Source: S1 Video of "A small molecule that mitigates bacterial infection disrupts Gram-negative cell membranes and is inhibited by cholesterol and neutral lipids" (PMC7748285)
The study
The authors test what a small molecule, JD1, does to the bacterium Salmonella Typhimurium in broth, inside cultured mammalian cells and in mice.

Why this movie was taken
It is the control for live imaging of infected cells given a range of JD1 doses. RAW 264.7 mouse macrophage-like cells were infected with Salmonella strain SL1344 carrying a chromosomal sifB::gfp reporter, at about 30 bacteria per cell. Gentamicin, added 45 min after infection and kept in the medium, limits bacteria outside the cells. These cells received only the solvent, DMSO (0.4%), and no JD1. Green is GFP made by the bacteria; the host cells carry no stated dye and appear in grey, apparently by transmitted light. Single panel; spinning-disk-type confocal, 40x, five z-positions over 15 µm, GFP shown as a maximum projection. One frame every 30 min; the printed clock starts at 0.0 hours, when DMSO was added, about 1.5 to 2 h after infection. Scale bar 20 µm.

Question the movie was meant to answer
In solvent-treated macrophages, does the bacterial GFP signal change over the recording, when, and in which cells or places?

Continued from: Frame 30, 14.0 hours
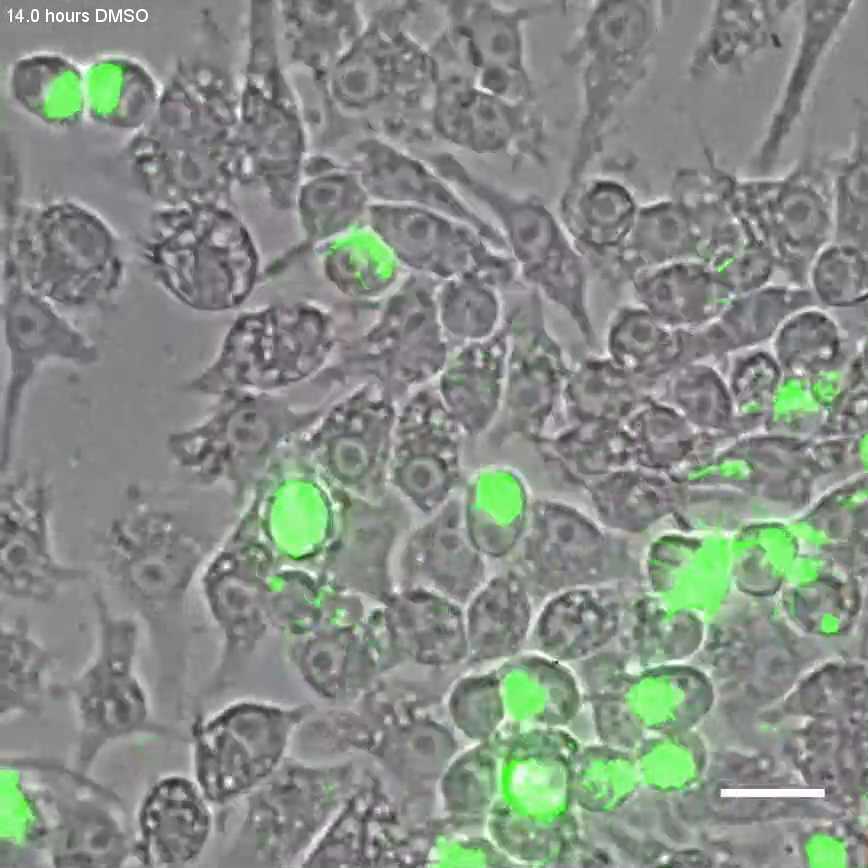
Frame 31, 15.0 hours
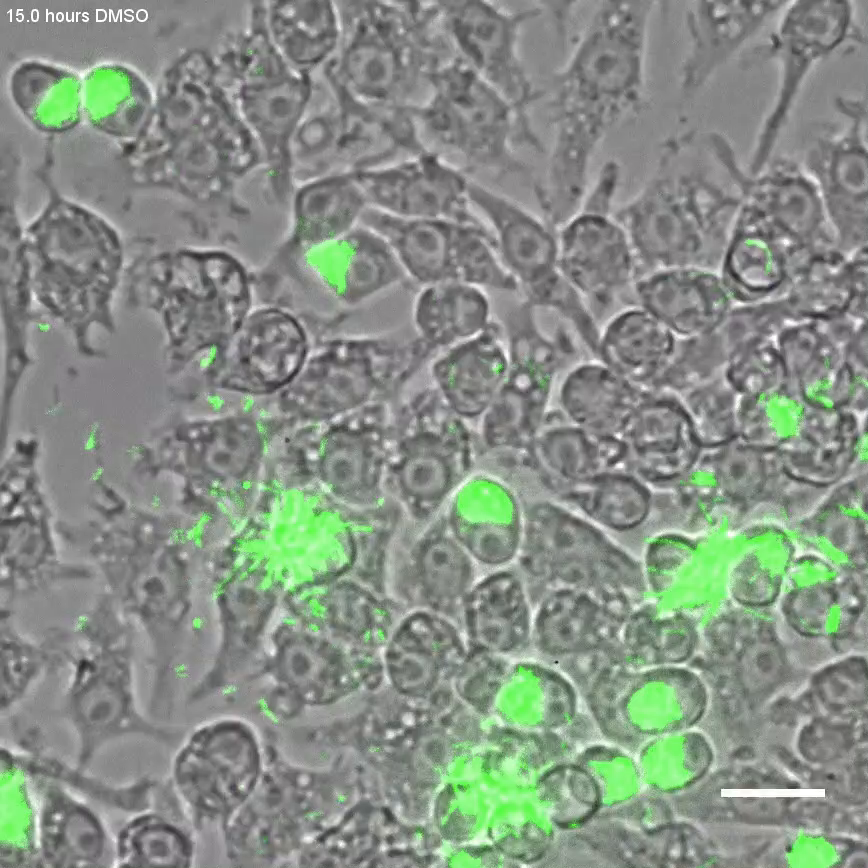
Salmonella is now escaping from hosts it has filled: two heavily loaded macrophages appear to have ruptured within a single half-hour step. The almost filled, rounded host loses its smooth outline, and its compact mass becomes a frayed burst of rods pointing outward, with separate GFP-positive bacteria scattered up to about 45 µm away over neighbours and open ground. The strikingly refractile host likewise gives way to a loose, irregular spread, so its refractility probably marked failure rather than simple rounding.

Growth cannot scatter bacteria this far this fast. Lytic death is the likely cause, perhaps pyroptosis, which Salmonella triggers in macrophages in other work [PMC11957546], or mechanical overload; neither is tested here. Released bacteria could seed neighbours, but gentamicin may kill them, and their GFP can outlast death.

The redistributed cluster is also loosening: the border between its two loaded hosts is no longer seen and thin rods reach beyond their outlines. Burden alone does not set the timing, because other packed hosts stay intact, one with its mass sharply bounded beside a visible nucleus. The lacy host flattens and condenses its bacteria into one mass.

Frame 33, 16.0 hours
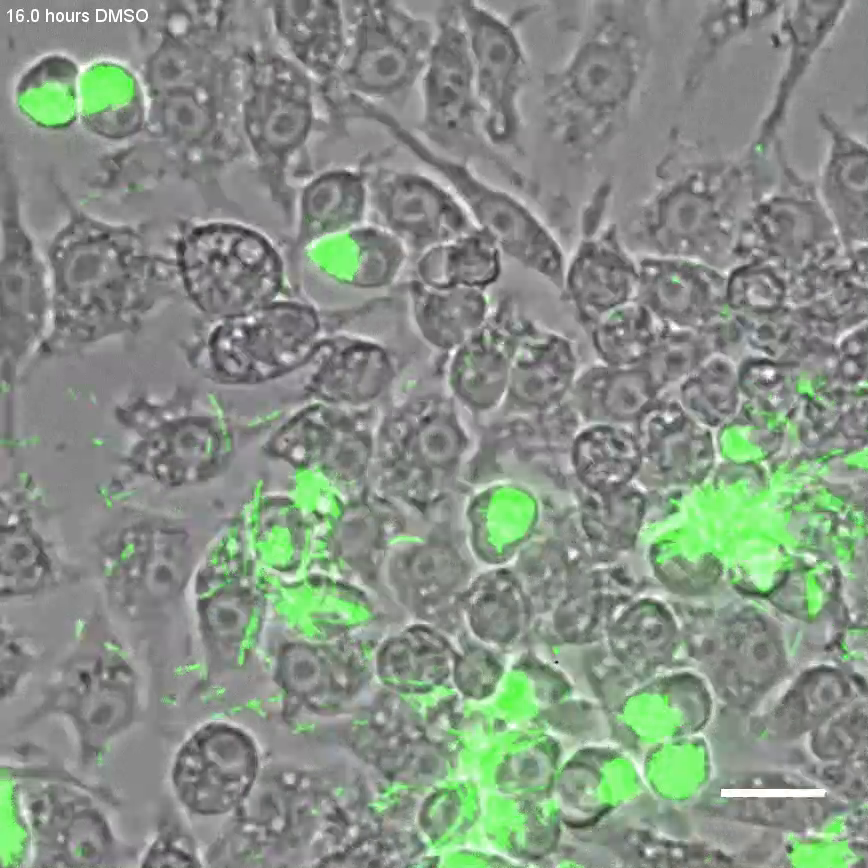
A third Salmonella-packed site now appears to break open, while released bacteria collect around surviving macrophages. The redistributed cluster looks little changed for the first half hour, then becomes a broad, frayed mass of outward-pointing rods with bacteria scattered beyond it, as in the earlier ruptures; the dying host's outline cannot be resolved.

At the first burst, the ragged mass splits within half an hour, and by 16 hours separate clumps lie over or within neighbouring macrophages, one inside a rounded outline. Macrophages probably bind and engulf freed bacteria and debris, though the projection cannot distinguish uptake from surface attachment, and GFP does not prove viability. Several rods on nearby cells reach about 10 µm, so filamentous bacteria are plausible here, alongside chains.

Intact hosts continue filling: one rounded macrophage loses most of its GFP-poor gap within half an hour, from growth, cell contraction or reorientation. Rupture therefore remains staggered rather than synchronous.

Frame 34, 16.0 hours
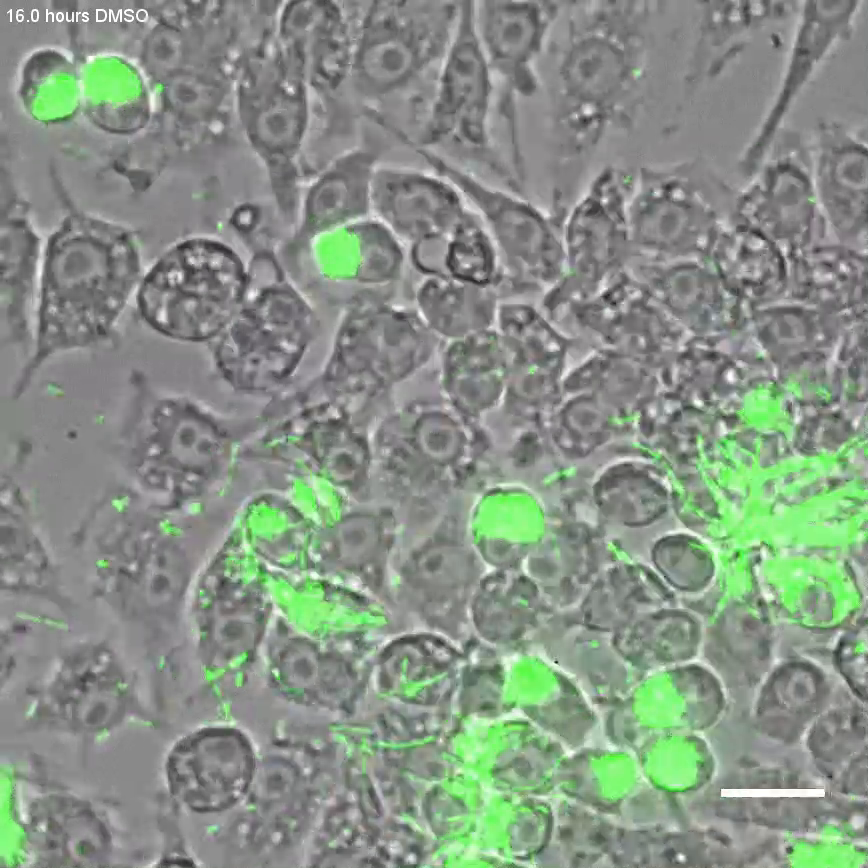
Salmonella freed at the third rupture is spreading across neighbouring macrophages, probably within one half-hour step, since the printed clock has not advanced. The frayed mass opens into branching strands, some over 20 µm long. That is too fast for growth, so these are probably bacteria, some perhaps filamentous, aligned along cell borders and processes or drawn out by moving hosts. A rounded cell partly covered by the mass is now largely clear of GFP and smooth-edged, so it was probably not the burst host.

Beside the strands, a macrophage shows GFP almost all around its nucleus, near where one held a single narrow patch. Rapid uptake of freed bacteria could explain this, but so could rearrangement of its own burden, bacteria on its surface, or the adjacent loaded host having shifted by about 10 µm into that place. Near the first burst, rods now cross another rounded macrophage, with the same ambiguity between uptake and attachment.

Two packed, intact hosts regain GFP-poor gaps, so the recent filling partly reflected contraction or reorientation rather than growth alone.

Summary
Salmonella taken up by macrophages sits in vacuoles, where acid and scarce nutrients are known to induce SPI-2 genes; sifB::gfp reports bacteria running this programme. At 0 hours only a few hosts held dim puncta. By 2 hours expression had risen in a minority, and from about 3 to 7 hours GFP-positive bacteria filled the cytoplasm of some hosts, which implies replication on top of stronger expression. Between about 8 and 12 hours, scattered bacteria gathered into dense masses beside GFP-poor cytoplasm, probably through growth and vacuole clustering. Most loaded hosts kept intact outlines, and at least two GFP-positive hosts divided, passing bacteria to both daughters. From 15 to 16 hours, two and then probably three packed hosts broke open, scattering rods over neighbours. Many macrophages stayed dark throughout, and some packed hosts were still intact at the end. Without JD1, macrophage defences plus gentamicin therefore did not contain infection in every cell.

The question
Yes. Bacterial GFP rises greatly, inside a minority of macrophages: GFP-positive area grows roughly 30-fold by 7 hours and keeps rising to the end. Comparing 0 with 7 hours shows sparse puncta replaced by heavily filled cells; 12 and 14 hours show dense intracellular masses; 16 hours shows frayed masses and scattered rods around surviving cells. The movie answers clearly whether, when and in which cells the signal changes. It answers only partly why: expression and bacterial number are not separated, saturation hides late growth, and cells move through the field. After rupture, the projection cannot place bacteria inside or on cells. One field without JD1 shows the untreated course, but cannot measure any drug or solvent effect.

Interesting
1. Packed hosts rupture at different times despite similar apparent burdens (14 to 16 hours). Host death signalling, rather than bacterial load alone, may set the timing. Rupture is likely, its mechanism unknown. Test with a membrane-impermeant DNA dye, caspase-1/11 or gasdermin D knockouts, and unsaturated GFP.

2. Long rods and strands, about 10 to 13 µm, appear in modestly infected cells, and longer strands after rupture. Some could be filamentous, stressed bacteria, others chains. Strands that broke into pieces and then looked continuous again do not decide between them, because imaged planes are several micrometres apart. Confidence is low. Test with membrane and DNA stains, finer z-steps and a sulA mutant.

3. GFP-poor macrophages accumulate refractile vesicles, and one repeatedly rounds and spreads. This could be macropinocytosis, lipid storage, a response to infected neighbours, or culture or solvent effects. Similar granular, vesicle-filled cells appear late in the companion movie with 5 µM JD1, where GFP stays sparse, so heavily infected neighbours are probably not required. The vesicles are clear, their cause a guess. Test with dextran uptake, lipid and lysosome dyes, and uninfected controls with and without DMSO.

